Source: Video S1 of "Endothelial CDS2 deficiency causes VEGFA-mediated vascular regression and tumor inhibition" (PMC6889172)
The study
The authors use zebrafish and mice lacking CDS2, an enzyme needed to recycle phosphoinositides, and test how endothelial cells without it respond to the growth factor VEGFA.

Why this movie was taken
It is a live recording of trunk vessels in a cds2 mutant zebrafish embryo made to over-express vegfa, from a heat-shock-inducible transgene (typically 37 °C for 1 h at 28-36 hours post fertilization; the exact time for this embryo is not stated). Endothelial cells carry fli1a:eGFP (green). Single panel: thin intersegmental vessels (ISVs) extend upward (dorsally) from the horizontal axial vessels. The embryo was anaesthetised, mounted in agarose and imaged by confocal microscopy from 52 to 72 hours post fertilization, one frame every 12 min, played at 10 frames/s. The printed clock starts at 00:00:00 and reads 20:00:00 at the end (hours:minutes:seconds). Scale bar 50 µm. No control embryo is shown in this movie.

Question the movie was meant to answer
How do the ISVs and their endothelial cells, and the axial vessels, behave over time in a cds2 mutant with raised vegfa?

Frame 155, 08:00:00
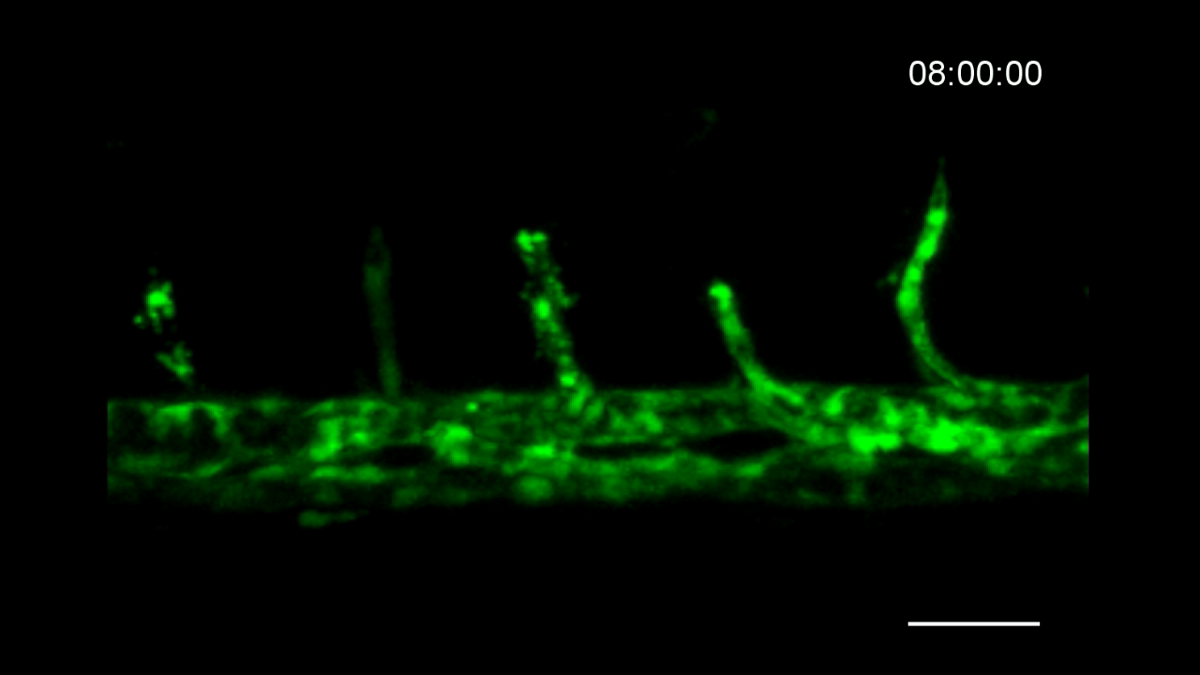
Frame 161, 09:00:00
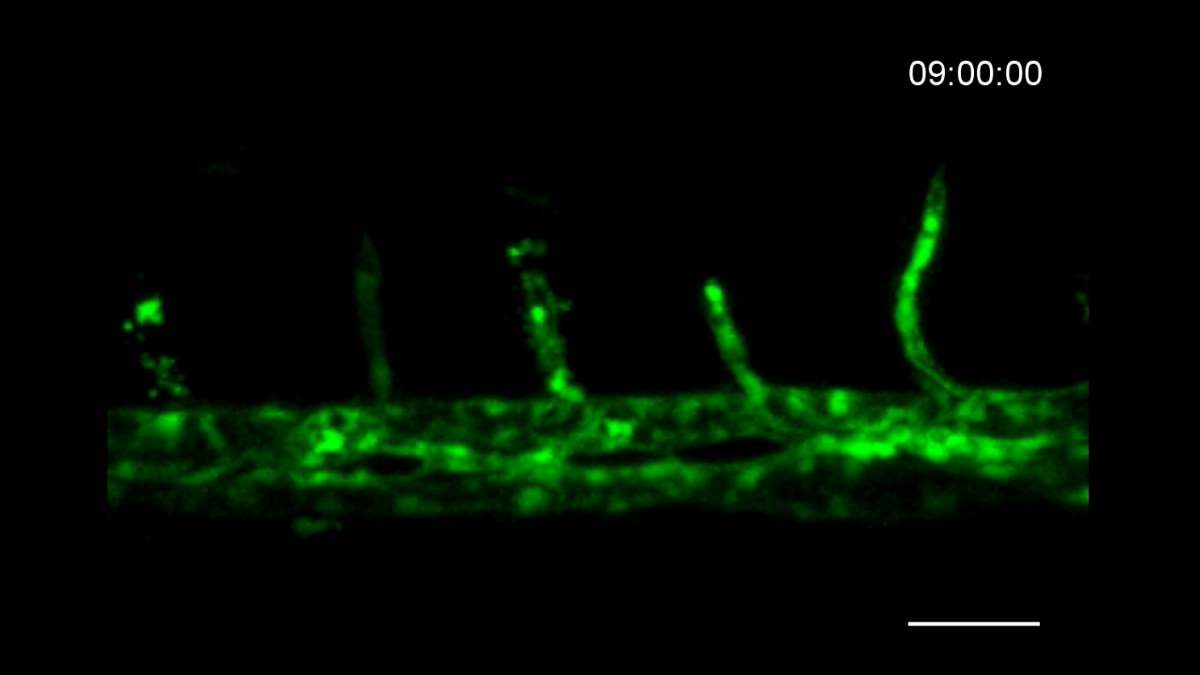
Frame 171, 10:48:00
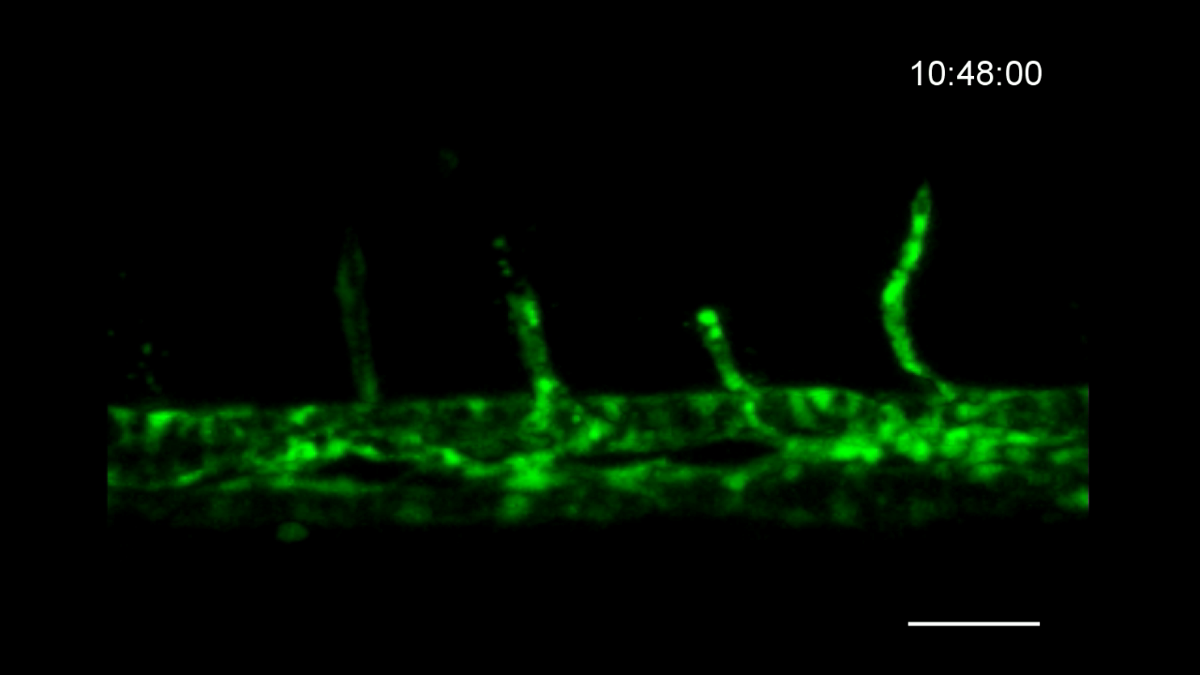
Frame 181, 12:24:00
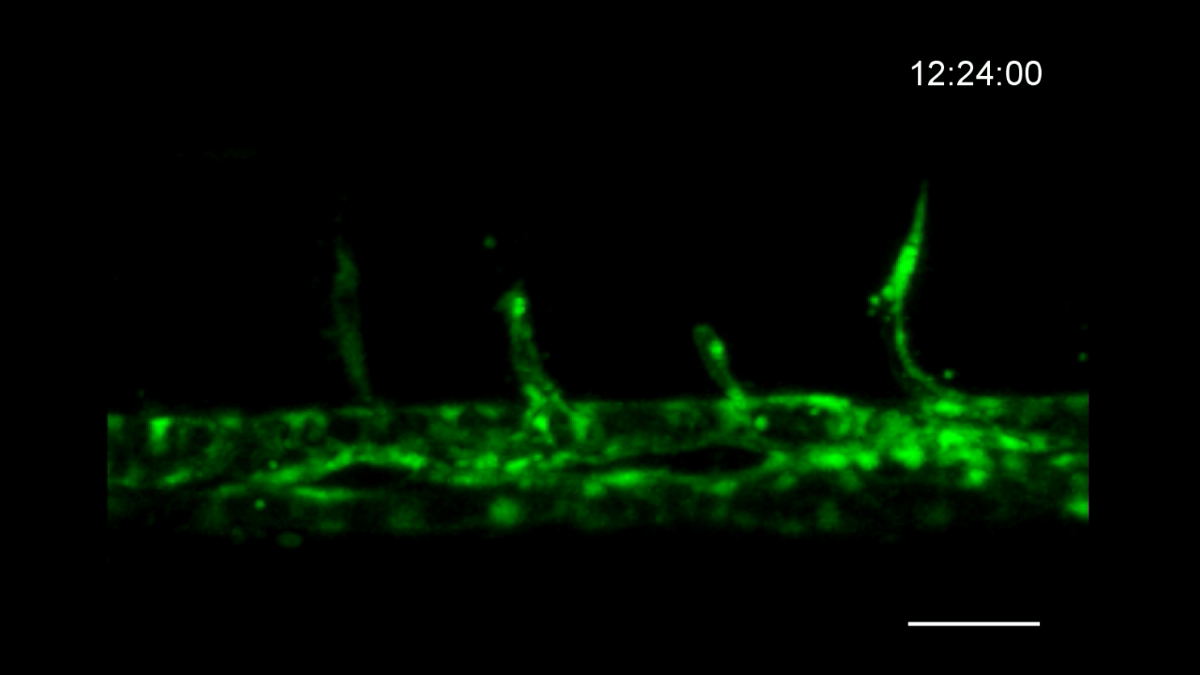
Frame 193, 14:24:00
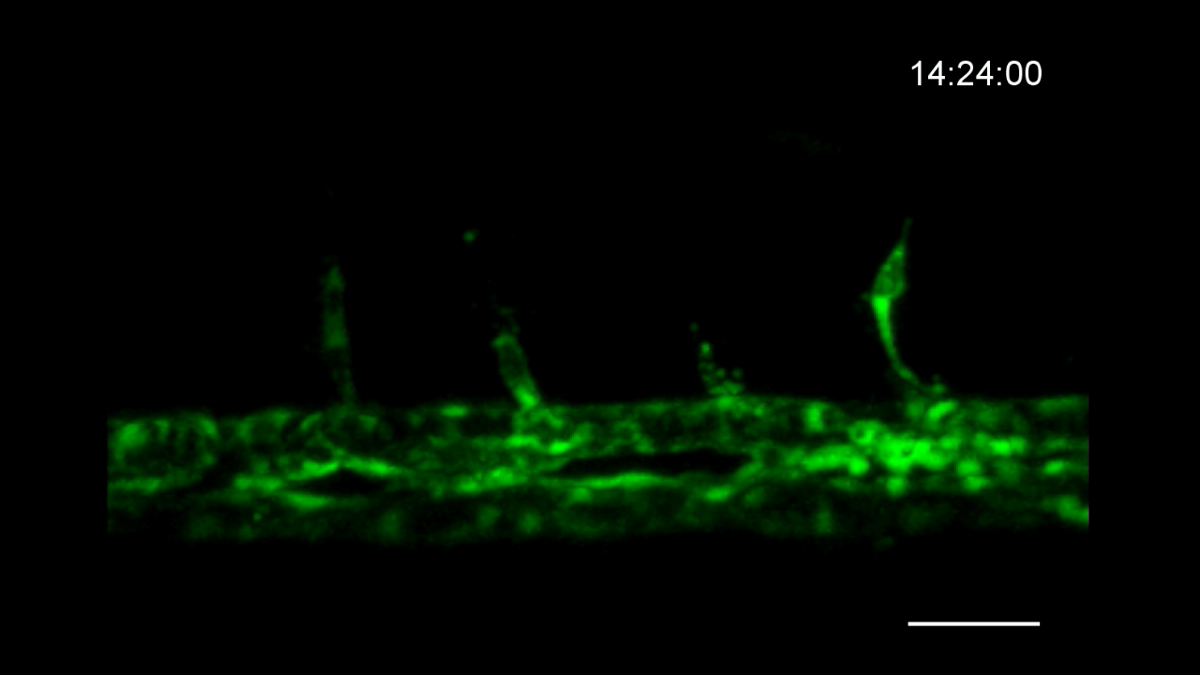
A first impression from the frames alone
The surviving ISV sheds fragments and frays in its lower half, then becomes a smooth thin strand. Seen: around 08:48-09:36 the lower part looks broad, with two parallel bright edges. At 11:12 it is ragged and beaded, with particles at the bend and base. By 12:24-12:48 it is a smooth, slender, continuous stalk, and it stays so to 20:00. Inference: this may be a near-miss in which one of two overlapping cells, or one side of a small lumen, was lost while the other kept the vessel connected. That would make breakdown cell-autonomous and survivable, and could explain why this vessel outlasts the others.

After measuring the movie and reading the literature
A breaking vessel sheds fragments but stays connected
In one zebrafish embryo whose trunk vessels are breaking down, one vessel burst into fragments in its lower half and came out about half as thick but unbroken, perhaps because one of its cells died and another survived.

The event is real, but whether one cell died and another survived cannot be told from this movie: the label fills the cytoplasm, nuclei are not marked, and my test for two separate strands before the burst was inconclusive.

What is seen, in 1 of 5 vessels in one embryo: until about 09:00 the lower half of the rightmost intersegmental vessel is broad, with two edges. A compact bright body moves down it, from about 29 um above the axial vessel at 08:12 to 5 um at 10:48. Its outline becomes uneven at about 10:36 and is broken up at 11:00, with particles at the bend and base. By about 12:36 a smooth thin strand is left. Width falls from 9.3 to 5.0 um, and vessel signal by 47% by 13:12-14:00 against 6% in the axial vessels; the vessel reaches the axial edge in all 101 frames. Drift, bleaching or focus do not explain this. Against a simple story, the base had already thinned before the fragments, the top shrank as well, and particles are few.

My best reading, at 0.6, is that one of two or more overlapping cells burst just short of the axial vessel. It rests largely on analogy. In S4, with nuclei labelled, 1 of 3 vessels shows two neighbouring nuclei fragmenting one after the other. In S2, one vessel sheds beads along one side of an intact strand. In S1, ISV2 and ISV3 also break in two steps. None of these shows a spared cell holding a vessel together. The spared nucleus in S4 and the stumps of ISVs 2 and 3 broke later, so survival is not lasting there. A single cell shedding cytoplasm, or loss of one lumen wall, remains open. Cell autonomy is untested, as all cells are mutant, and the wild-type movie is too young to be a control.

The paper already reports reverse migration, bursting before merging and about 65% apoptosis, and marks the serial bursts in S4. Its Figs. 4, 6 and S6 show only endpoints. Reduction to one bridging cell is known by migration (Lenard 2015), and endothelial apoptosis during pruning in zebrafish is known (Zhang 2018). What is left as new is small: one vessel, measured, that stays connected through such an event.

Time-lapse of cds2 mutants with mosaic two-colour cytoplasm plus nuclear and junction markers would settle it.

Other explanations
1. One cell sheds blebs or cytoplasm and narrows without dying (0.18). For: continuity in all frames; no nucleus visible. Against: only the analogy with S4.
2. One wall of a small lumen is lost, or a lumen collapses (0.1). For: two edges at 08:00-09:12. Against: fragments. No angiography.
3. A cell mainly merges into the axial vessel, little death (0.08). For: descent, base already thinner before the fragments. Against: break-up and particles.
4. Rotation, focus, drift, bleaching or display (0.04). Against: edge-referenced measurement, -47% versus -6% axial, free particles and a sharp strand in the same frames. Raw z-stacks not available; Methods give 2-3 um steps.

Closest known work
Nearest: PMC6889172 (source; opened). Same: reverse migration, bursting before merging, serial bursts marked in S4. Left as new: one measured vessel that stays connected and thinner through such an event.
PMC4401649 Lenard 2015 (opened): multicellular segment reduced to one bridging cell in zebrafish pruning. Similar end state; by migration, no dying cells seen.
PMC6031709 Zhang 2018 (opened): EC apoptosis in 8 of 55 zebrafish brain pruning events. Same fragmentation; there the segment is pruned.
PMC4401640 Franco 2015 (opened): regression by migration, including ISVs, without evident death; suggests apoptosis follows failure to integrate into a neighbour.
PMC8038986 (opened): review, EC death a minor contributor to pruning.
PMC3795766 (abstract only): multicellular to unicellular before detachment.

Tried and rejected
Two analyses with a wrong axial edge were discarded (the panel ends at x=1089) and one used a fixed edge; a check crashed. First two-ridge count and the straightened one do not establish two strands. Whole-vessel roughness failed to flag the visible bursts of ISV1, ISV3 and ISV4, although their areas fall to zero, so roughness is weak evidence. My earlier statement that the pre-burst thin line is the surviving strand is withdrawn.

